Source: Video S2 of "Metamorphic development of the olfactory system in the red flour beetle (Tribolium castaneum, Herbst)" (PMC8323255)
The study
The authors follow the olfactory system of the red flour beetle from larva to adult, using reporter lines that label sensory neurons, antibody and f-actin staining of the brain, detection of newly born cells, and knockdown of the odorant receptor co-receptor Orco.

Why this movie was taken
It is part of the basic description of the antenna's olfactory sensory neurons (OSNs) in the living pupa; no knockdown is mentioned. The animal carries Orco-Gal4 x UAS-DsRed, a partial line in which DsRed (red) marks OSNs, though not necessarily all of them. It is a stereomicroscope time-lapse at about 30°C, a single-panel close-up of one antenna; a companion movie shows the whole head capsule. It opens with a title card. Approximate minutes and pupal stage (P, percent of metamorphosis) are printed on the frames; the title card gives about the first 30 h, roughly P0% to P20%. White lines and text were added afterwards; the curved line appears to outline the antenna. Frame interval and scale are not stated.

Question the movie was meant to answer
Where in the antenna are the labelled OSNs during early metamorphosis, and does their distribution or signal change over time?

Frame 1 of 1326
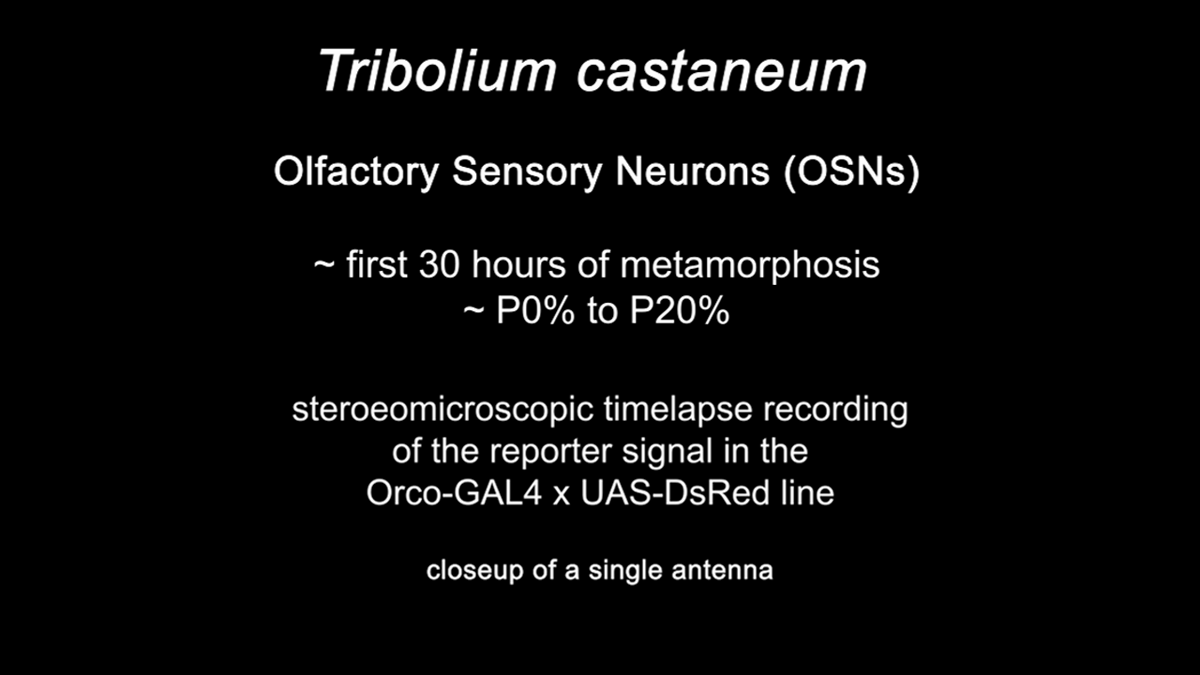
The subject is the pupal antenna of the red flour beetle, at the point when a short larval appendage is being replaced by the adult one. In the adult, olfactory sensory neurons (OSNs) sit beneath cuticular sensilla on the antennal club, the enlarged three segments at the tip. Each OSN sends a dendrite into a sensillum, where odorant receptors act with the co-receptor Orco, and an axon along the antennal nerve to the antennal lobe of the brain.

Orco-Gal4 drives DsRed in about half of the antennal Orco neurons, and the published UAS line shows no antennal signal without a driver (PMC5067906), so the reporter is specific but incomplete. That UAS line carries DsRed-Express (PMC5067906), a faster-maturing DsRed variant (PMC1192791), so if it is the one used here, new signal should follow the driver by hours at most. Fading need not coincide with shutdown, because the protein can outlast expression. Signal at the start could therefore come from persisting larval OSNs, while later signal could come from newly differentiated adult ones; the reporter alone cannot separate these.

This opening frame is a title card, so no antenna or neuron is visible and the starting state is still unknown. It sets the window at roughly P0–20%, the first 30 hours, and the test is whether labelled OSNs persist, disappear, move or newly appear as the antenna remodels.

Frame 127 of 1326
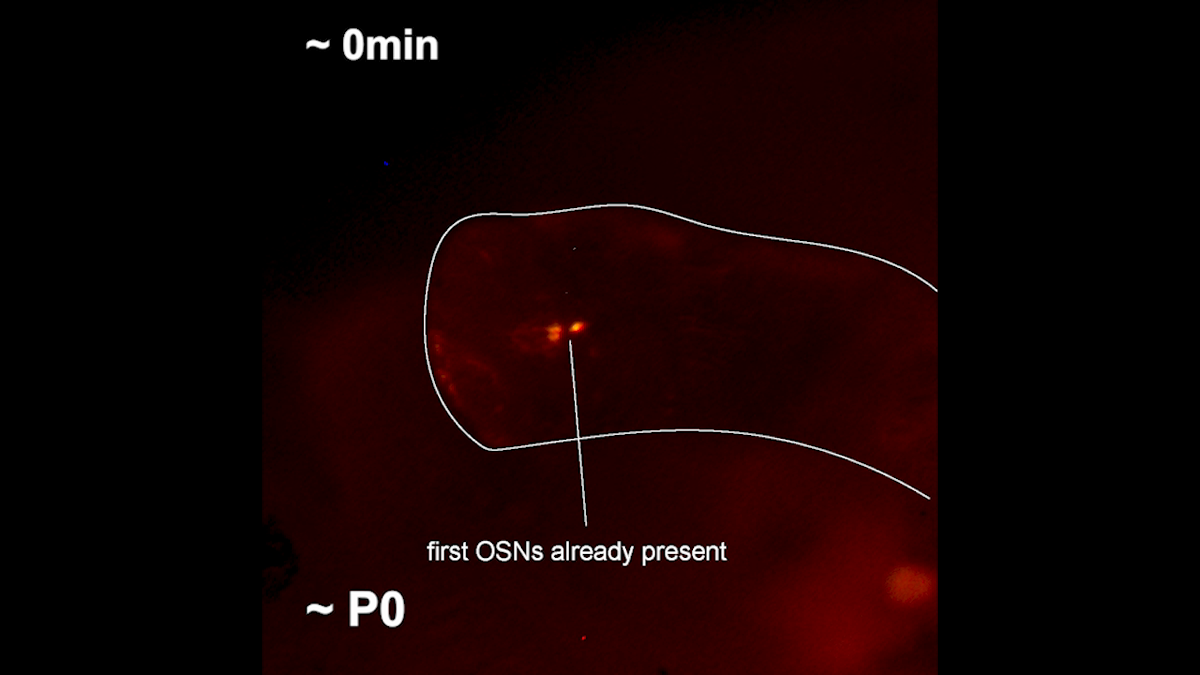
At the very start of pupation the antenna already holds a few Orco-driver-positive neurons, while most of the appendage is unlabelled. The DsRed sits in a compact group deep in the distal part, set back from the tip: one bright soma-sized spot beside what looks like a close pair, probably only a handful of cells. Fainter strands run from the pair toward the tip; these could be dendrites, though out-of-focus cells would look similar. Two much dimmer points are also present, one just proximal to the group and one in the terminal part, so labelling may already extend beyond the obvious cluster.

A signal this strong at ~0 min must have built up earlier, so the driver switched on before pupation, in the prepupa or larva. The authors' label, "first OSNs already present", fits early-born adult neurons, but persisting larval OSNs are not excluded by this frame. Weak specks along the tip margin may be dim neurons or cuticle autofluorescence. This sets the baseline: if adult OSNs differentiate during the next 30 h, labelled cells should appear or brighten beyond this cluster.

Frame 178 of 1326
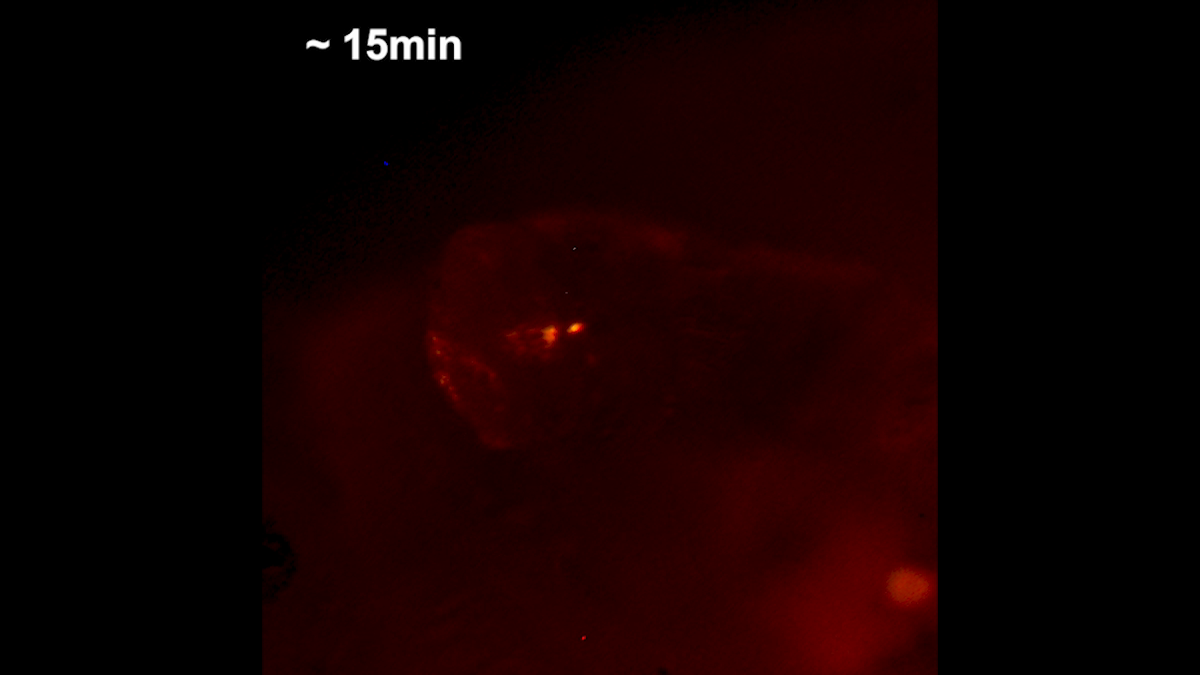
The same few OSNs persist through the first ~15 min, and no clearly new labelled cell joins them. The proximal soma holds its place, while the distal pair and the fine strands leading from it toward the tip have altered slightly in shape and sit a little farther from that soma. This probably reflects small movements of a soft, freshly formed pupal appendage, driven by hemolymph pressure or body movement, or a slight focal change; it is too little to show neurons migrating.

The specks along the tip margin and the antennal wall stand out more, but wall and specks brighten together, and fifteen minutes is short for DsRed to be made and mature. A focus or exposure change is therefore likelier than a new wave of driver activity. The specks recur along the same stretch of the tip, so they are real structures, though they could still be dim neurons, sensillar structures or autofluorescent cuticle.

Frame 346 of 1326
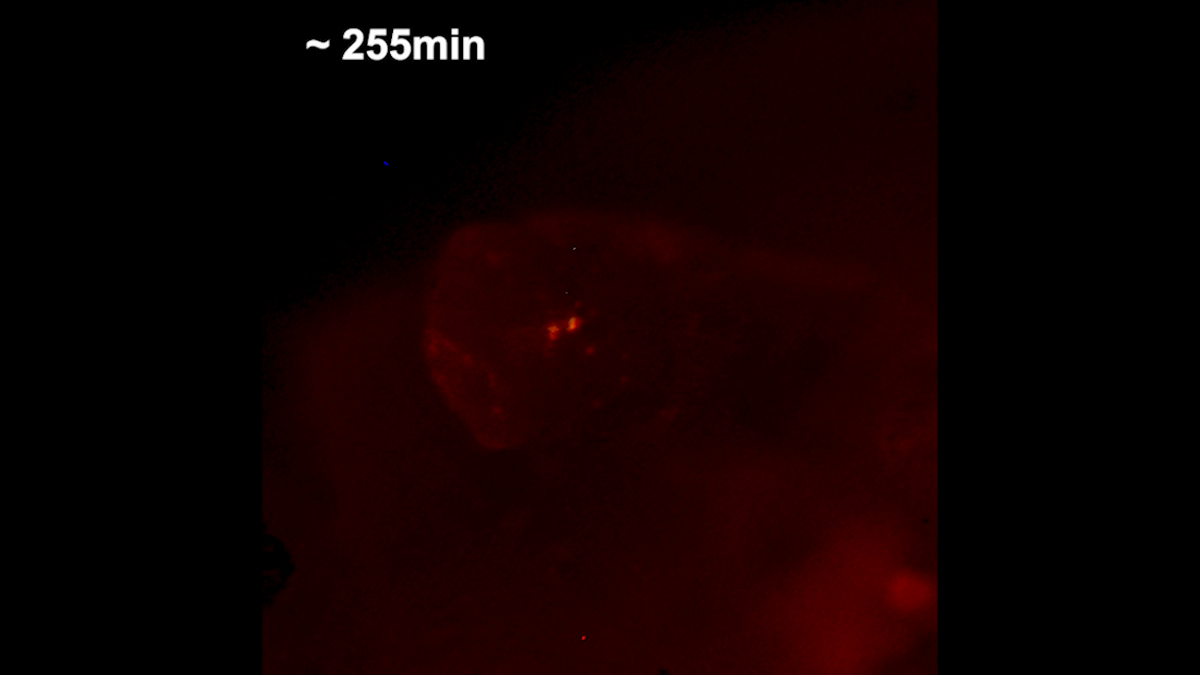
The original OSN group survives the first four hours, while a few dim fixed points beyond it probably begin to accumulate DsRed. The clearest lies just proximal to the group: it was already faintly visible at the start and roughly doubles in contrast by ~255 min. A similar point in the terminal part of the antenna also strengthens from ~100 min. Both hold position while the head dims by about 13%, which argues against drifting hemocytes and against an exposure change, and fits OSNs filling with reporter. More scattered points emerge by ~255 min.

The strands running from the group toward the tip lose most of their signal between ~15 and ~90 min, and the tip-margin specks fade with them. The specks then partly recover by ~150 min before fading again, so a change of focus or posture explains much of this loss better than degenerating larval cells. One thin, dim line remains that fits a distally directed dendrite. The two main spots also dim, but the proximal one is at the display maximum for the first ~2 h, so its true loss cannot be read, and bleaching or weaker illumination probably contributes. This is not evidence of cell death.

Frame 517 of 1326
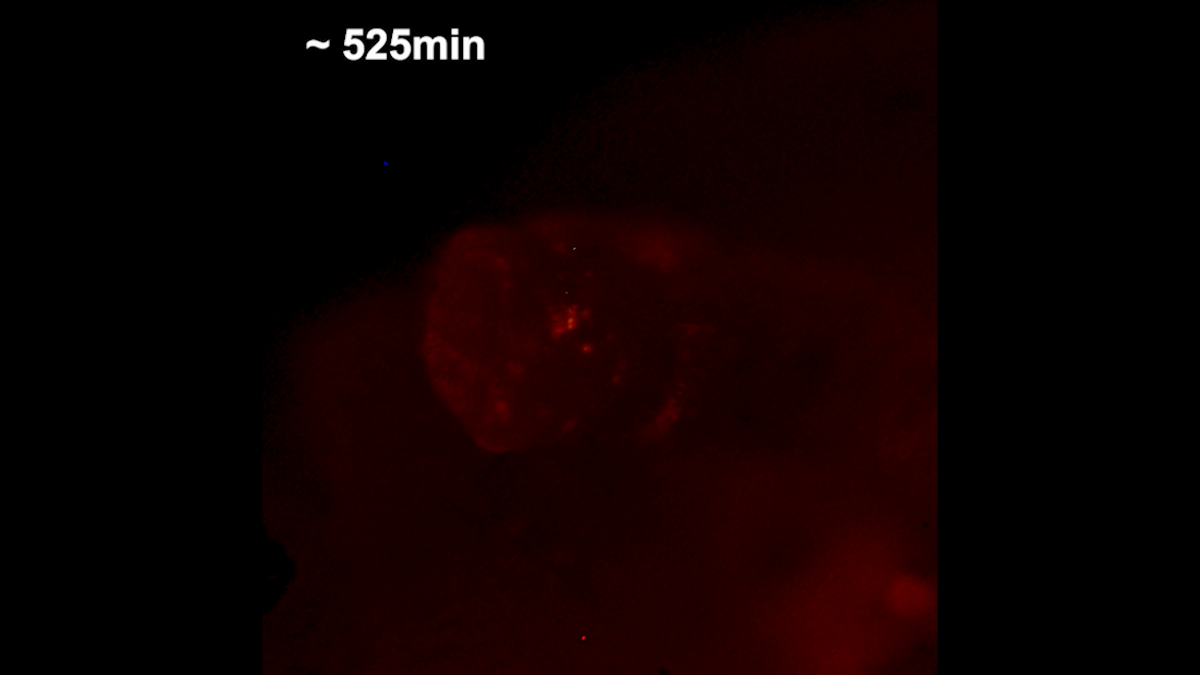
New cells in the club are probably accumulating DsRed in several places while the original OSN group loses its sharp, bright form. The point just proximal to that group holds position and brightens by about half from ~255 to ~525 min, and fixed points in the terminal part of the antenna rise as well. Farther proximally, a streak strengthens from ~300 min, and by ~525 min it and fainter patches trace a broken arc across the antenna. In the adult, segments 9 and 10 carry their basiconic sensilla in a ring at the distal edge (PMC5067906), so this arc may be a forming segmental set of OSNs, although autofluorescence at a segment fold is also possible.

The original distal spot meanwhile breaks into a dimmer, grainy patch, its neighbour narrows into a short line, and small points appear around both. The group's peak falls by about a third, but its total signal falls by only about 15%, little more than the head tissue dims. Its DsRed is therefore mostly spread over more and smaller structures rather than lost. That fits cells rearranging, extending processes or being joined by neighbours better than degeneration of the whole group, though loss of single cells cannot be excluded.

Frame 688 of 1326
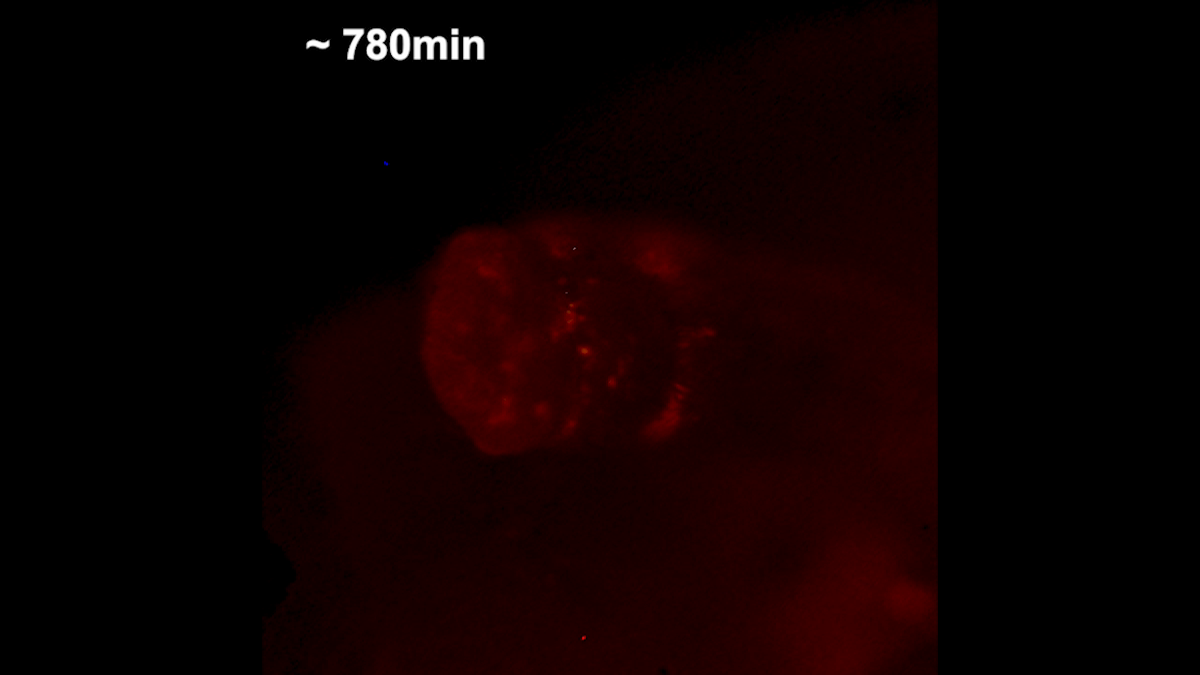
Labelled OSNs are probably now differentiating in several groups along the club rather than in one place. By ~780 min (about P9%), the fixed points brighten gradually into three rough sets: patches inside the terminal segment, a line of points through and beside the original group, and the proximal arc. All three rise over the same hours, so no set clearly lags. In adults, Orco-positive neurons are confined to the three club segments (PMC5067906), so this pattern fits one set per segment; a dark band already separates the arc from the middle set, but the terminal border is unclear. The surrounding head does not brighten, which argues against an exposure change.

In the arc, short parallel lines become visible from ~585 min and sharpen into a comb-like row. They could be dendrites filling with DsRed as they align with future sensilla; folded cuticle is less likely but not excluded. The diffuse glow in the terminal segment also rises, perhaps from many dim or out-of-focus cells.

The original group does not keep fading: its total signal stays roughly level while its peak drops and small strokes emerge in the same place, and its proximal neighbour becomes the brightest spot. This fits early cells remaining and changing shape, possibly joined by new ones, better than their disappearance.

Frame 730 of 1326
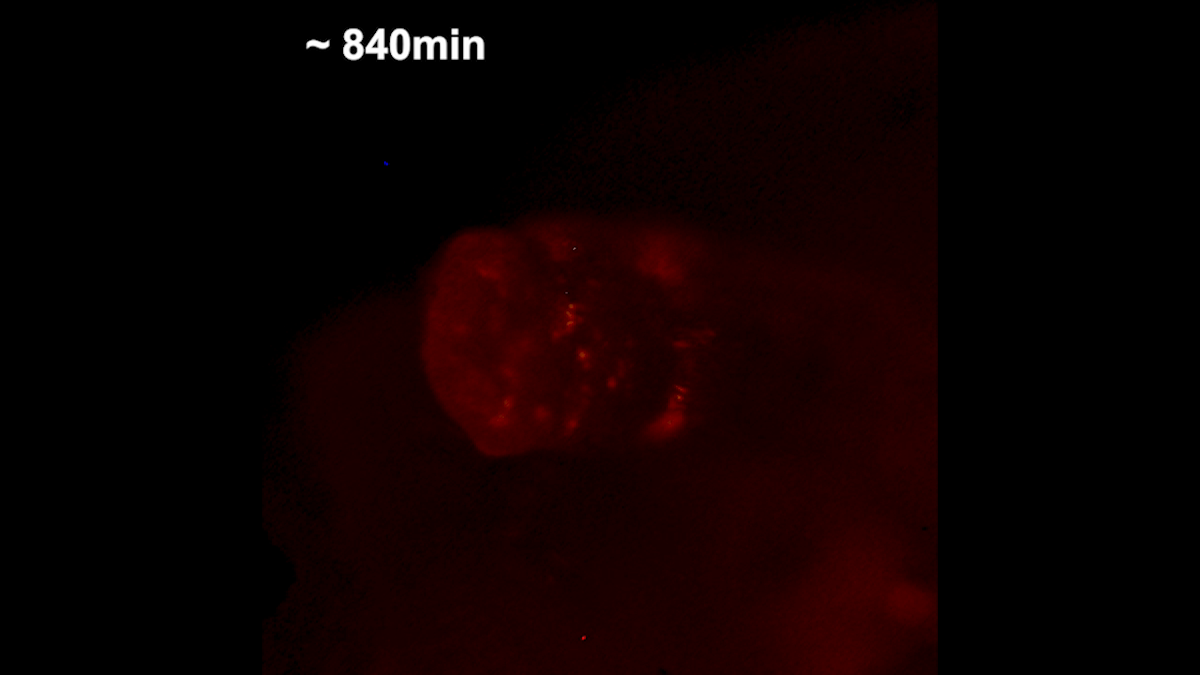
The labelled OSNs are probably concentrating DsRed in fine processes as their dendrites take shape, without any clear new group of cells appearing. In the proximal arc, the short parallel lines sharpen into separate strokes with brighter points by ~840 min. The original group resolves further into a similar short row from ~795 min, with little change in its total signal, which fits processes of differentiating OSNs rather than debris from dying cells.

Two small points also sharpen within the terminal segment's lower patch, but only at ~840 min, so they need to persist to count. The isolated spot proximal to the original group dims slightly, while the diffuse glow in the terminal segment barely changes, so reporter is not rising everywhere. The points could be dendrites seen end-on or DsRed aggregates, and a small focal shift could contribute to the sharpening.

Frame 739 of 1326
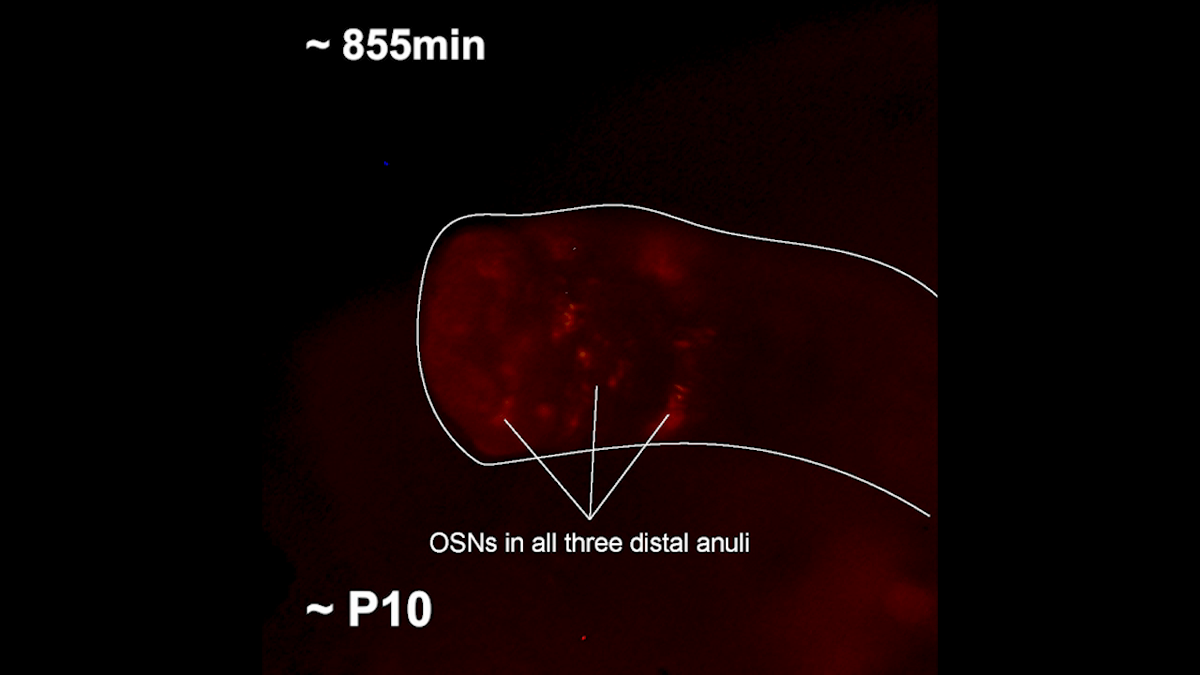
By about P10, the antenna holds Orco-driver-positive OSNs in all three distal annuli, the units that form the adult club. No clearly new cell appears between ~840 and ~855 min. The authors' pointers fall on the lower patch of the terminal annulus, the points around the original group and the proximal arc, which supports the earlier reading of one set per annulus, although the border between the terminal and middle annuli remains unresolved. The shaft proximal to the arc stays without distinct labelled cells, so differentiation already matches the adult restriction to the club.

Of the terminal patch's two small points, the upper persists, while the lower lies at the tip of the drawn pointer and cannot be judged. Mean signal in the club is unchanged, and the nearby head dims by only a few percent, so this step shows neither gain nor loss of reporter.

Fixed points in all three sets were already faintly visible hours before this label, so the driver became active in each well before P10. The order in which cells became conspicuous may therefore reflect brightness and depth as much as birth order.

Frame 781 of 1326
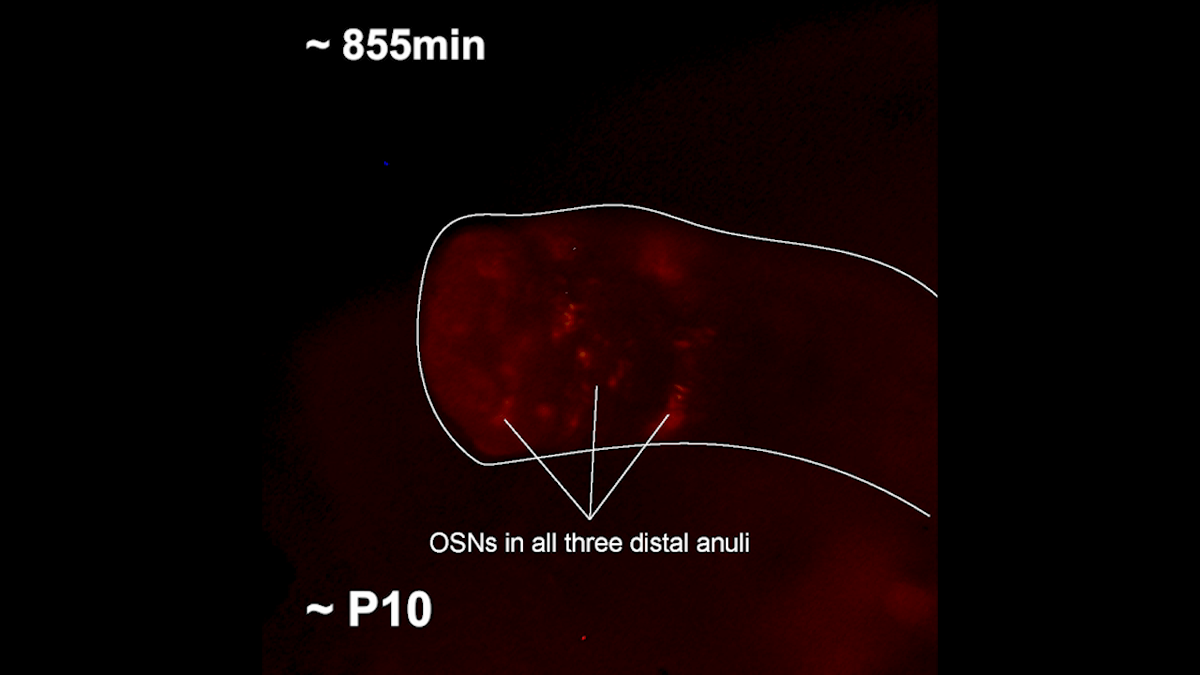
The antenna shows no developmental change here: the clock stays at ~855 min and the labelled structures keep the same shapes and positions, so this is a held image and not a pause in OSN differentiation. The unchanged points therefore say nothing about how stable these cells or their processes are, and the doubtful point in the terminal annulus still needs a later time to be tested.

The held view does show that the proximal set extends across most of the antenna's width, from the sharp strokes at one margin to a broad, blurred patch near the other. That patch could be more OSNs of the same annulus lying out of focus on the curved surface, which would make the arc part of a ring around the annulus. Autofluorescent tissue would also explain it, because no separate somata or dendrites are resolved there.

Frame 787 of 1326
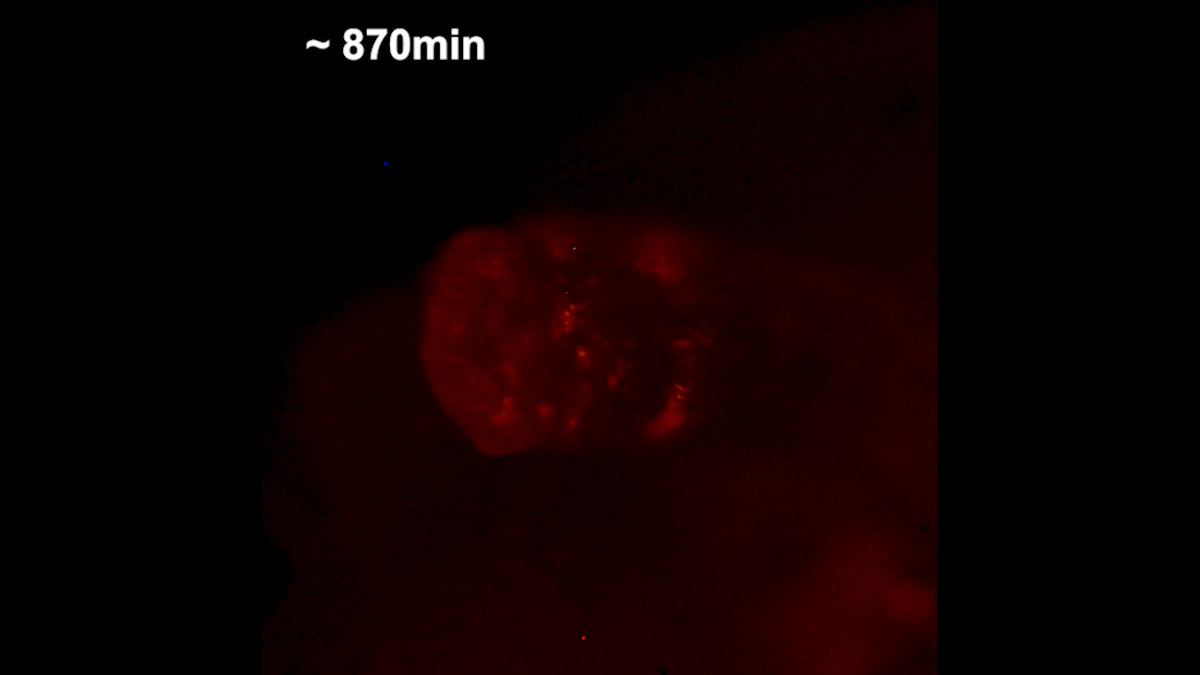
The OSN sets in the three distal annuli keep their layout as the clock moves from ~855 to ~870 min, and no new labelled cell is clear. The club brightens by about 2%, but the nearby head rises by at least as much, so this single 15-min step reflects imaging and not new DsRed.

The more useful result concerns the terminal annulus: with the drawn pointer gone, both small points in its lower patch are visible at the same place as before. This supports fixed structures, perhaps dendrites or small somata.

In the proximal set, the short strokes remain beside a broader bright patch at the antennal margin. This could be a cluster of OSN somata with their dendrites alongside, but no connection between strokes and patch is resolved.

